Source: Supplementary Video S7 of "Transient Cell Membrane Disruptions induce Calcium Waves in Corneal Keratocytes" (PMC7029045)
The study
The authors use a multiphoton laser to make a small, transient tear in the plasma membrane of one corneal stromal cell (keratocyte), in human or mouse cultures or in human corneal tissue, and record calcium in that cell and its neighbours under different media and drugs.

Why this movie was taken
It is the calcium-free condition for cultured primary mouse corneal stromal cells (passages 3-6, from C57BL/6 mice), bathed in calcium-free keratinocyte medium (K-SFM); the comparison is K-SFM plus 1 mM calcium. Cells are loaded with the calcium dye Cal-520-AM (green, brighter when calcium rises). The red circle marks the laser target on the source cell (one 820 nm pulse at full power, region 9 µm across). Single field, 20x objective, 50 scans at 1 scan per second, about 50 s. The frame showing the pulse is not stated; no clock or scale bar is printed. The strip at the left edge is not explained.

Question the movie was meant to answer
Without calcium in the medium, does calcium signal change in the targeted cell or in other cells after the laser pulse, and if so where and when?

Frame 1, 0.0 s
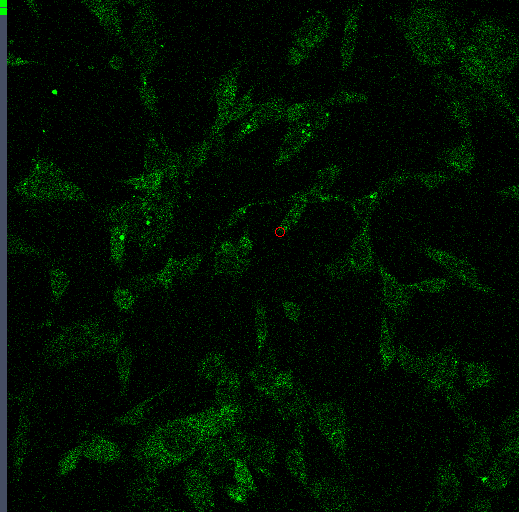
These cultured corneal stromal cells are at rest, holding cytosolic calcium low, as healthy cells do by pumping it out across the plasma membrane and into the endoplasmic reticulum (ER). Cal-520 is dim throughout the field, and no cell or group of cells stands out as responding. The modest differences between cells probably reflect dye loading and cell thickness as much as calcium, and the few bright specks are probably dye trapped in organelles or debris.

The cells are spindle-shaped or branched, and several appear to touch through thin processes, as keratocytes do in the stroma, where gap junctions link them. The laser target lies at the tip of one slender cell whose other end meets or crosses a long process near its neighbours. That cell is as dim as the rest, so the pulse has either not been fired or has not yet raised calcium.

A membrane tear normally lets calcium rush in down a steep gradient, helping to trigger resealing. Calcium-free medium largely removes that source. Any rise would therefore point to internal stores, mainly ER release, while a rise in neighbours would suggest a messenger passing through gap junctions or released outside, such as ATP acting on purinergic receptors. Leaking dye could instead dim the wounded cell.

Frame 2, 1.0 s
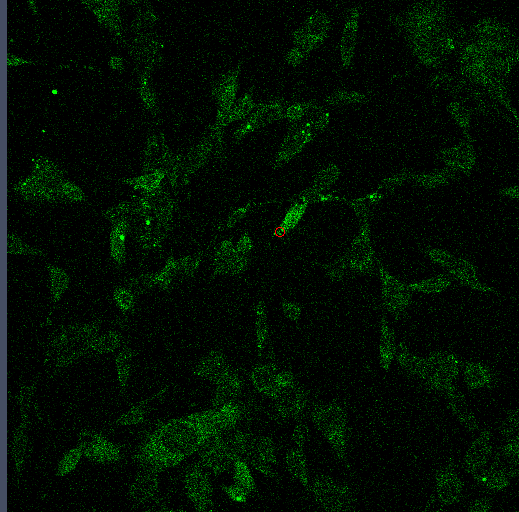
The targeted cell has raised its cytosolic calcium: Cal-520 climbs to about 2.5 times its starting level along the slender cell body leading away from the laser target, while other cells keep their resting signal. The pulse was therefore probably fired between these two scans. With little calcium outside to enter through a tear, the rise probably comes mostly from inside the cell. The ER is the largest candidate, but light-damaged mitochondria, other organelles or trace calcium in the medium could contribute. In mechanically stimulated astrocytes, the stimulated cell's own rise needs neither outside calcium nor IP3-driven release [PMC5640625], so ordinary ER signalling should not be assumed here.

The rise fills roughly 35 µm of cell, if the circle is drawn to scale, within about one scan. Buffered calcium diffusing from the wound should need longer, so release was probably relayed along the cell or triggered at many sites at once. A few bright specks also appear at the wound itself, probably dye caught in damaged membrane or debris.

The brightening stops near the crossing process, and the segment beyond stays dim, so that segment is probably a separate cell. No spread to other cells is evident yet.

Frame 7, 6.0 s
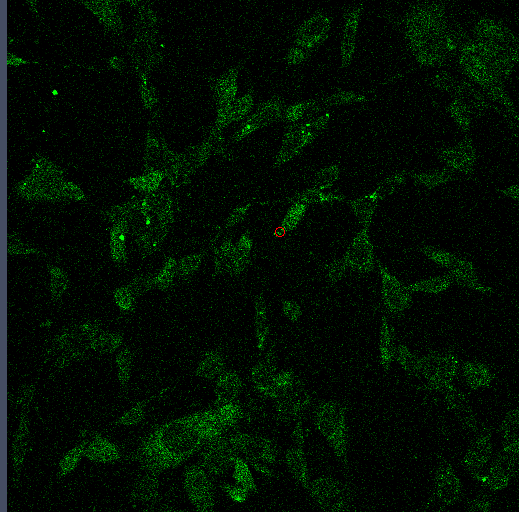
The targeted cell is bringing its cytosolic calcium back down, but is only about halfway there. Cal-520 is brightest along its body at 1 to 2 s, then falls steadily, and at 6 s about half of the rise remains. A single early peak with no later climb fits a brief release from a limited internal store with little influx to prolong it.

The fall is uneven. The half nearest the wound keeps roughly 30% of its rise at 6 s, while the far half keeps about 70%. Pumping into the ER (SERCA) and out across the plasma membrane should act along the whole cell, so the faster loss beside the target suggests that calcium, or dye carrying it, is also escaping through the tear into a medium that holds almost none. A difference in pump density or cell thickness could do the same.

No other cell shows a rise that stands out from scan-to-scan flicker. Even the segment just beyond the crossing process stays dim, so about 5 s after the rise there is no clear sign of a messenger raising calcium in neighbours.

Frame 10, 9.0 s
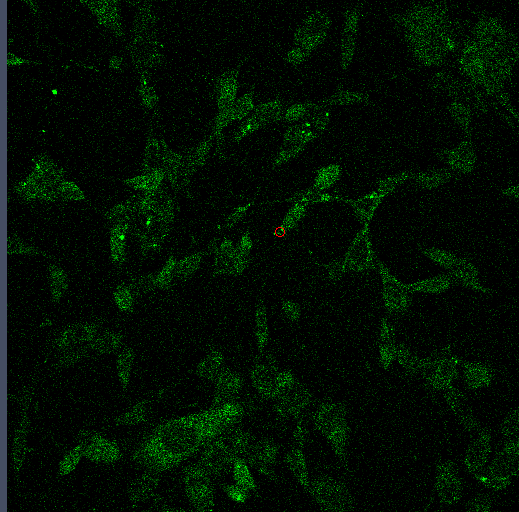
Two untargeted sites are now raising their calcium. The centre of the branched cell, where the crossing process reaches it, brightens first, at about 7 s, and its upper arm begins to follow at 9 s. The cell just beyond the crossing process, at the far end of the targeted cell, starts at 8 s and is far brighter at 9 s, while the targeted cell has lost about four-fifths of its own rise. An onset about 7 s late, in a segment the first signal never entered, supports reading this neighbour as a separate cell, though a late-releasing part of the same cell is not excluded.

Calcium simply spilling across should have dimmed with distance, so both cells are probably releasing their own ER stores, with little calcium outside to enter. The trigger could be IP3 passing through gap junctions, or ATP from the wound acting on purinergic receptors.

The branched cell's centre lies farther from the target than the neighbour does, yet its weak rise begins no later. That could mean fast relay along the crossing process, although the process itself does not visibly brighten, or a more sensitive cell. The cluster nearer the target stays at rest.

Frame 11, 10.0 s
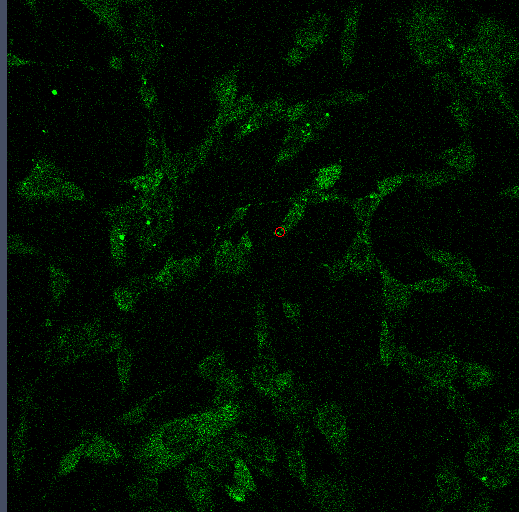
The neighbouring cell just beyond the crossing process is still releasing calcium faster than it clears it. Its Cal-520 signal rises again between 9 and 10 s to about four times its resting level, making it the brightest cell near the wound, while the targeted cell keeps falling with no second rise. The neighbour's signal now exceeds that of the cell that was hit, so passive spillover is unlikely to explain the rise. This strengthens the case for release from the neighbour's own ER.

The neighbour's rise builds over two to three scans, whereas the targeted cell brightened within about one. A slower climb would fit IP3 accumulating and opening ER channels, with released calcium probably promoting further release, but it does not show whether the trigger came through gap junctions or as extracellular ATP.

The branched cell is responding too: its upper arm has already made about half of its jump in two scans, after the weaker rise at its centre. Release is therefore spreading outward along that cell from the point where the crossing process meets it, at very roughly 15 µm per second. The cluster on the other side of the target has not clearly changed.

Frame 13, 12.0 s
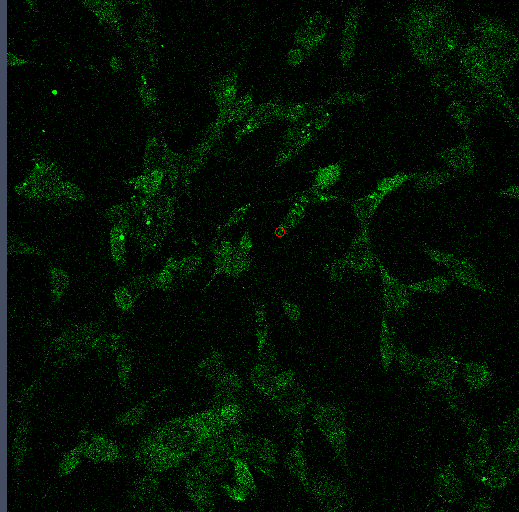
The branched cell's upper arm is now close to its calcium peak. Cal-520 there climbs steeply from 10 to 12 s, to more than four times rest, continuing the rise that began at its junction with the crossing process. The arms below stay near rest; they may belong to other cells, or their ER may not have been triggered.

This arm lies roughly 100 µm from the target, if the circle is to scale, and follows the first neighbour by about 1 s. That neighbour is holding near its peak. The order fits IP3 or regenerative release passed along touching processes. ATP could also diffuse this far in about 10 s.

The cluster on the other side of the target has also started: its main body brightens at 12 s, after resting through 11 s, and has made about a quarter of its rise. It is nearer to the wound than the cells that responded before it, so a freely spreading messenger would require cells of unequal sensitivity or delay.

The targeted cell has returned to about its starting signal, probably by clearing calcium, perhaps with some dye loss. With almost no outside calcium, the spreading responses probably draw on each cell's ER.

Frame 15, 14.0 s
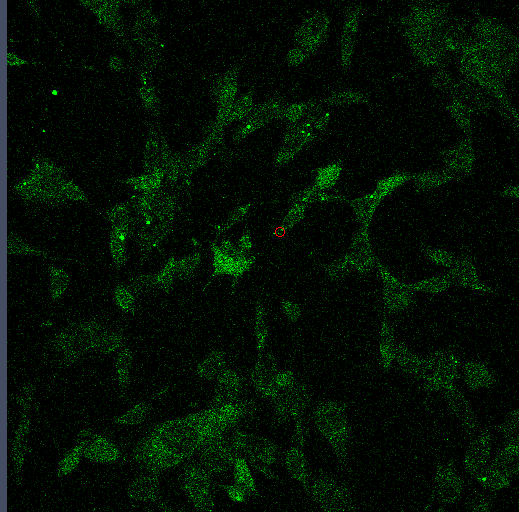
The cell cluster on the other side of the target is releasing calcium in force. Its Cal-520 signal, just starting to climb at 12 s, more than doubles by 14 s, reaching about nine-tenths of its eventual height. The rise is confined mostly to the main body, on the side facing away from the wound, and the lobes facing the target barely change. With little calcium outside, ER release is the likely source.

The cluster lies only about 45 µm from the target, if the circle is to scale, yet responds after the first neighbour (about 65 µm) and the branched cell (about 80 to 100 µm), so response order does not follow distance. No direct contact with the targeted cell is visible, which makes extracellular ATP plausible, with cells differing in receptor sensitivity or delay. A roundabout gap-junction route remains possible, since a faint process runs toward the cluster, but the small spindle cell along it shows no clear rise.

The first neighbour and the branched cell's upper arm stay close to their peaks; the targeted cell stays low.

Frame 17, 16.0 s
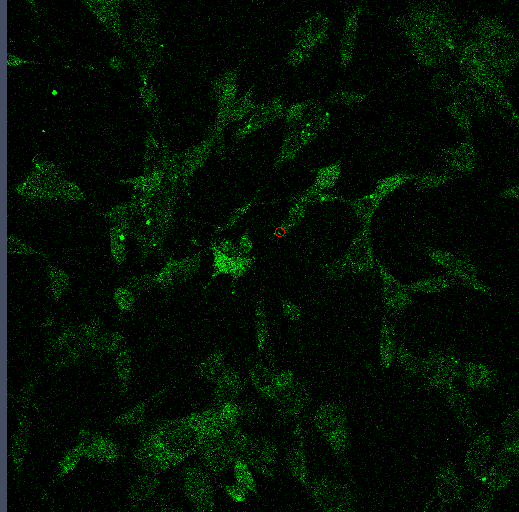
The cluster reaches its calcium peak, at about four times rest, so ER release there now roughly balances clearance. Its Cal-520 signal climbs a little further from 14 to 15 s and holds at 16 s, still brightest on the side away from the wound. The dimmer lobes facing the target may be thinner, or may belong to other cells that are not releasing.

The first neighbour has lost about a fifth of its rise, some 6 s after its peak, whereas the targeted cell lost half of its own in about 5 s. Continued IP3 production probably keeps the neighbour's ER channels partly open, whereas the wounded cell had a brief release and may also have lost calcium or dye through its tear. With almost no calcium outside, store-operated entry can contribute little.

The branched cell's upper arm stays raised without clear spread into its lower arms. Recruitment has not stopped: a long spindle cell about 100 µm from the wound, at the edge of the dense cell group on the side away from the branched cell, brightens at 15 and 16 s. Its rise is still modest, but it grows over successive scans, so this is probably another cell beginning to release calcium.

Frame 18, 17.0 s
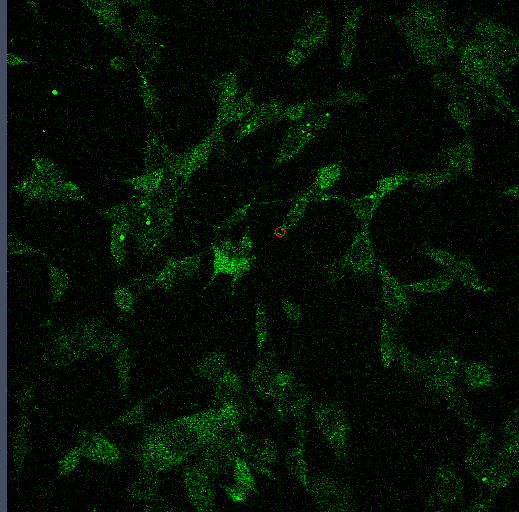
A further untargeted cell is now clearly raising its calcium. The long spindle cell at the edge of the dense group, about 100 µm from the wound and on the opposite side from the branched cell, gains Cal-520 signal sharply between 16 and 17 s, reaching more than twice its resting level. The brightening runs along its whole body and stops at the cells it touches, so it is a whole-cell release, again probably from the ER. It starts about 7 s after the first neighbour and 3 s after the cluster, so the signal is still finding responsive cells some 16 s after the targeted cell's own rise.

The cluster near the target is still the brightest, perhaps just past its peak. The first neighbour and the branched cell's upper arm stay raised, so release there still nearly matches clearance by pumps. The targeted cell stays low, with no second release.

The crossing process can be followed faintly toward the small spindle cell beside the cluster, which keeps a roundabout gap-junction route open. That small cell still shows no clear rise, though IP3 could pass through it without triggering release. Extracellular ATP remains at least as plausible.

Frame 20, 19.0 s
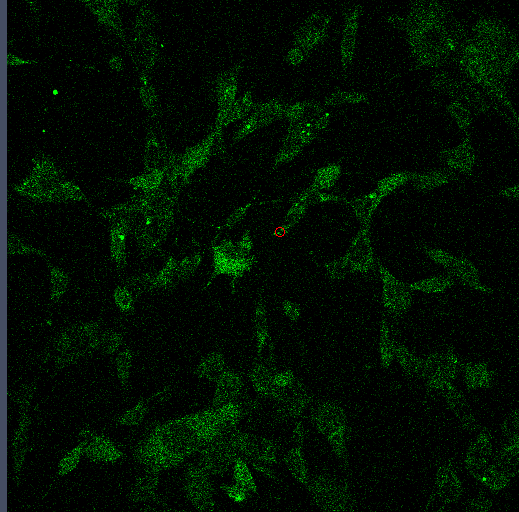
The long spindle cell reaches its calcium peak at 18 s, at nearly three times rest, and is holding close to it at 19 s. It is the fourth untargeted cell to respond, and like the others it climbs over about three scans, as expected if IP3 builds up and ER release then feeds on itself.

The cells that responded earliest are starting to clear calcium faster than they release it. The first neighbour has lost about a third of its rise, and the branched cell's upper arm nearly a fifth. The cluster, which responded later, has lost only about a tenth. Cells that never responded do not dim to match, so bleaching is an unlikely cause. Each cell therefore seems to run its own rise and recovery from its own start time, and there is no shared signal switching off everywhere at once.

SERCA and plasma-membrane pumps are probably gaining on an ER release that is weakening, either because stores are running down or because IP3 is falling and its channels are closing; the frames cannot separate these. The targeted cell stays low.

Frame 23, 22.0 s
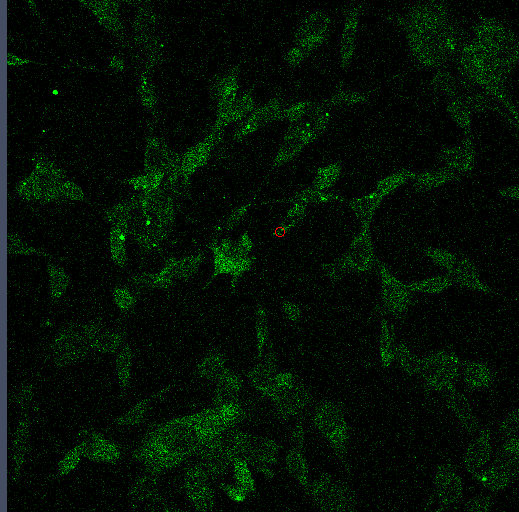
The responding neighbours are continuing to clear calcium. From 19 to 22 s Cal-520 in the cluster falls to about 70% of its rise and evens out across the cell as its brightest side loses the most, though it is still the brightest responder. The branched cell's upper arm keeps about 60% of its rise and the first neighbour just under half. The long spindle cell, last to join, is only starting down.

Each of these cells raised its calcium within a few seconds but is lowering it more slowly. That fits pumps working against ER release that is tapering off and has not stopped abruptly, probably as IP3 is broken down or stores empty. No cell shows a second rise, so there is no sign of oscillation yet.

The next cell along the chain from the branched cell's upper arm may be starting to brighten, but weakly. If it is, release is still being handed on from cell to cell there.

The targeted cell is now slightly dimmer than before the pulse, mostly in the half near the wound, and looks patchier. Resting cells have not dimmed, so this probably reflects some loss of dye.

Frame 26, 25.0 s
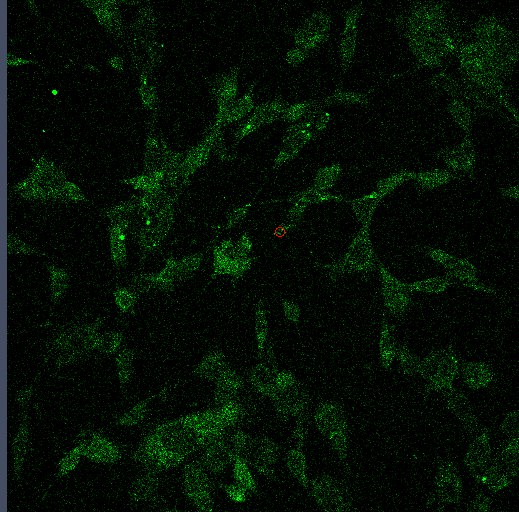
Most responding cells are about halfway through clearing their calcium, and one more cell has joined. The cluster, the branched cell's upper arm and the long spindle cell each keep roughly half of their Cal-520 rise at 25 s, and the first neighbour about a quarter. SERCA and plasma-membrane pumps therefore probably now exceed a dwindling ER release. With almost no calcium outside, emptied stores can refill only from what SERCA recaptures, which could help explain the lack of oscillation, though falling IP3 would do the same.

The next cell along the chain from the branched cell's upper arm, roughly 145 µm from the target, has brightened steadily since about 21 s to nearly twice its rest level. Its rise is weaker and slower than the others, and it starts about 12 s after the arm beside it. That fits a waning trigger handed on through contact with the arm, although a dilute, late-arriving extracellular messenger such as ATP could act the same way.

The targeted cell is faint near the wound and now below its starting level, while resting cells keep theirs, consistent with low calcium and some dye loss. The frames cannot show whether its membrane has resealed.

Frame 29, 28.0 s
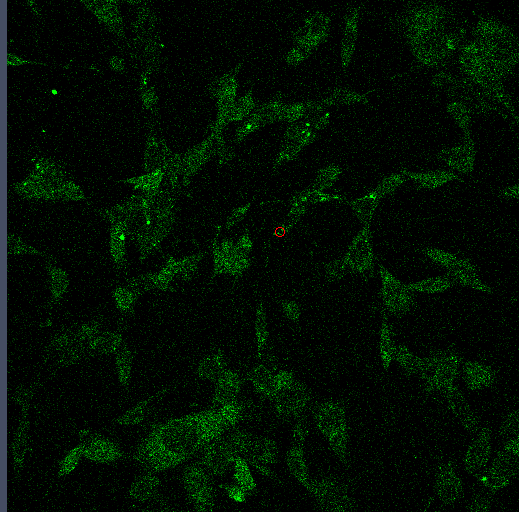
The first four responding cells are well on the way back to rest, while the last one holds its calcium up. Between 25 and 28 s, Cal-520 in the cluster, the branched cell's upper arm and the long spindle cell falls to a little under a third of each cell's rise, and the first neighbour keeps only about an eighth. The loss slows as cells approach rest, as expected when ER release has largely stopped and pumps have little excess calcium left to remove.

The next cell along the chain from the upper arm is at its weak peak, somewhat under twice rest, while the arm beside it is recovering. A cell can therefore still release calcium more than 25 s after the targeted cell's rise, even with almost no calcium outside.

The larger cell groups farther from the wound, beyond the cluster, vary only within scan-to-scan flicker, so no late wave has reached them. The targeted cell stays faint and patchy with no second release. Low calcium or lost dye could each contribute, but it now lies below its own starting level, which points to dye, and its membrane state remains unknown.

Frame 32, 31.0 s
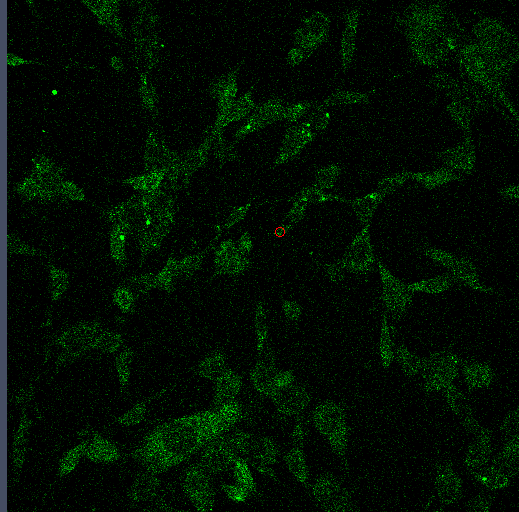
The early responders have almost settled. From 28 to 31 s, Cal-520 in the cluster and in the branched cell's upper arm falls to about an eighth of each cell's rise, and the long spindle cell and the first neighbour differ little from rest. ER release in them has probably stopped or become small enough for the pumps to balance it. Whether the stores are empty or IP3 has simply fallen cannot be told without a second stimulus. The next cell along the chain from the arm is the exception, still close to its weak peak. No other cell starts a new rise.

The targeted cell still holds dye, but not evenly. The half near the wound has dropped to about half of its starting signal and its interior looks hollow, leaving a faint outline and a few specks, while the far half keeps most of its own. Loss of freely dissolved dye, with some trapped in organelles or membrane, would look like this. Its signal is no weaker than at 28 s, so the loss has probably slowed or ended. That would fit a small or resealed tear, but it is not proof of repair, especially since low outside calcium is known to impair resealing in other cells.

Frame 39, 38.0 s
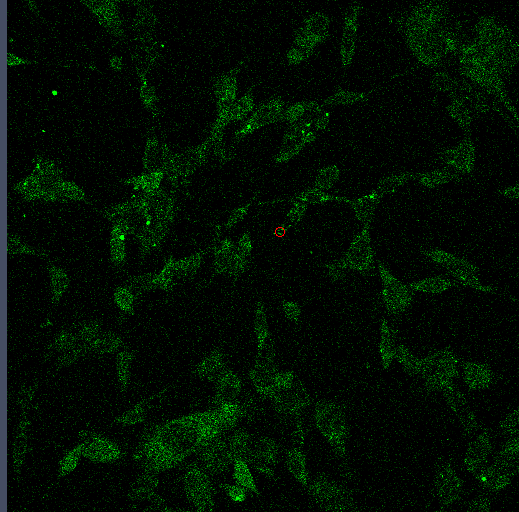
The network comes fully to rest between 31 and 38 s. The last responder, the next cell along the chain from the branched cell's arm, starts down at about 33 s and is near its resting Cal-520 signal by 38 s. The cluster finishes its slow fall by about 36 s, and the first neighbour, the arm and the long spindle cell stay low. Cells that never responded keep their signal, so this last dimming is continued calcium clearance, with little part for bleaching. No cell begins a new rise and none fires again.

The quiet suggests the wound is no longer supplying an effective trigger, probably because IP3 or ATP has been broken down or diluted. Partly empty stores or desensitised receptors could also prevent a second release, particularly with almost no calcium outside to refill the ER.

The targeted cell remains faint but traceable along its body, so it has kept some dye. It shows no late calcium rise, but without an outside source, even an open tear might not produce one.

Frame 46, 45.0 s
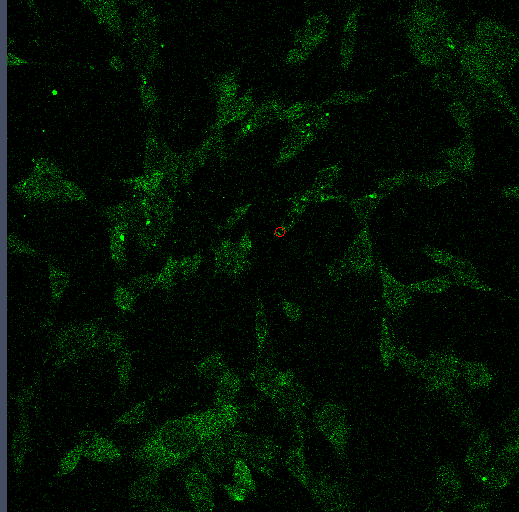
The network stays at rest from 38 to 45 s: no cell starts a calcium rise, and Cal-520 in the cluster, the first neighbour, the branched cell's upper arm, the long spindle cell and the chain cell beyond the arm varies only as much as in uninvolved cells. Pumps in the responders probably now just balance a small resting leak from the ER.

The first four responders have now been quiet for over 20 s since their signals began to fall, and the last for about 12 s, so each has made one release, with no oscillation or returning wave. Spent stores, lost IP3 or ATP, and desensitised receptors all remain possible reasons.

The targeted cell's body is still traceable and has hardly dimmed since 38 s, which supports the view that any dye loss has slowed or stopped. That fits a small or closed tear, but calcium-free medium hides the influx that would reveal an open one.

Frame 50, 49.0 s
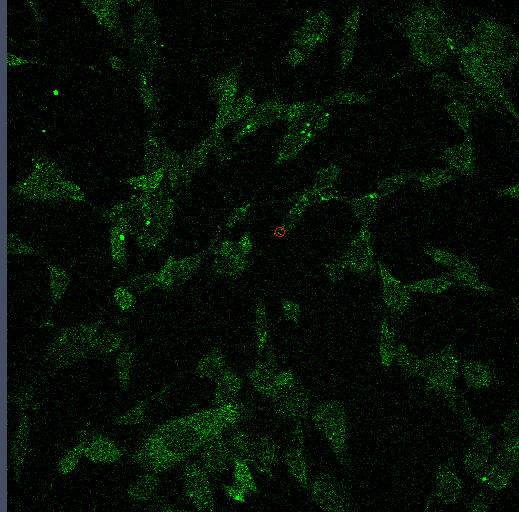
The network ends the recording at rest: from 45 to 49 s no cell starts a calcium rise, and Cal-520 in the targeted cell and in all the responders stays within scan-to-scan flicker. Pumps and the small resting leak from the ER therefore probably remain in balance.

Over the whole movie, calcium-free medium did not prevent signalling. The targeted cell rose by 1 s, had lost half of its rise by about 6 s and was back at its starting signal by about 12 s. The branched cell (centre at 7 s, upper arm from 9 s), the first neighbour (8 s), the cluster (12 s), a long spindle cell about 100 µm away (15 to 17 s) and, weakly, the next cell along the chain (about 21 to 25 s) followed. The first four were near rest by 31 to 36 s, the last by 38 s. Internal stores, mainly the ER in the neighbours, probably supplied most of this calcium. The delays and out-of-distance order fit a messenger acting on cells of unequal sensitivity, but cannot separate extracellular ATP from IP3 through gap junctions.

The targeted cell ends dimmer than it began, most of all near the wound, so it probably lost dye. How much outside calcium would enlarge or prolong the response needs the 1 mM comparison.

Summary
Resting corneal stromal cells keep cytosolic calcium low by pumping it out and into the ER, so Cal-520 is dim at 0 s. The targeted cell rose to about 2.5 times its starting signal by 1 s, had lost half of that rise by about 6 s and was back at its starting level by about 12 s. Five untargeted cells then responded: the branched cell (centre at 7 s, upper arm from 9 s), the cell just beyond the crossing process (8 s), the cluster on the other side of the target (12 s), a long spindle cell at the edge of the dense group (15 to 17 s) and, weakly, the next cell along the chain from the branched cell (about 21 to 25 s). The first four were near rest by 31 to 36 s and the last by 38 s. No cell fired again before 49 s.

With almost no calcium outside, internal stores probably supplied these rises, and pumps probably ended them. The ER is the likely store in the neighbours; the targeted cell's own rise could also come from laser damage to other organelles. In many other cells, wounds signal to neighbours through released ATP or through IP3 crossing gap junctions; mechanically stimulated astrocytes use gap junctions nearby and ATP farther out [PMC5640625]. The movie cannot separate these routes, nor show whether the tear resealed.

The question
Yes. Without calcium in the medium, Cal-520 rises first in the targeted cell (1 to 2 s), then in five other cells out to roughly 145 µm, if the circle is to scale. The 10 s frame shows the first neighbour at its peak and the upper arm halfway up. The 17 s frame shows the neighbour, the arm and the cluster raised and the long spindle cell rising fast. The 28 s frame shows the chain cell at its weak peak as the others recover, and the 49 s frame shows rest. Most other cells never respond.

The movie answers clearly whether and where calcium changes, but timing only partly. The pulse frame is not stated, so delays count from the first visible rise, and the adjoining segment could belong to the targeted cell. The calcium source and the effect of added calcium remain untested here. In the single companion recordings, the response with 1 mM calcium reaches more cells, farther away and for longer. With thapsigargin the targeted cell still rises strongly, while only cells beside it follow. That fits a larger role for the ER in spread than in the first rise, but one recording each is weak evidence.

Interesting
1. Response order did not follow distance: the cluster, about 50 µm from the target, responded after the branched cell, about 80 to 100 µm away. This could mean unequal receptor sensitivity or relay through touching processes. I am fairly sure of the order, unsure of the cause. Apyrase or P2 blockers, gap-junction blockers, and flow across the dish would separate the routes.

2. The wounded cell lost half of its rise in about 5 s from its peak, while the four main neighbours took about 8 to 12 s. The neighbours may sustain IP3, whereas the wounded cell may lose calcium or dye, since its wounded end fell first. I am confident of the difference, less of its cause. An IP3 sensor and a calcium-insensitive reference dye would test this.

3. The wounded cell ended at about two-thirds of its starting signal, with the half near the target at about half and the far half at about four-fifths (49 s against 0 s). Uninvolved cells kept theirs, so scanning did not bleach it. Local dye loss, bleaching by the pulse or damage are possible, but the gradual fall after 12 s favours loss; confidence is good for the dimming, moderate for the cause. A reference dye, with propidium iodide added at successive times, would test leakage and resealing.

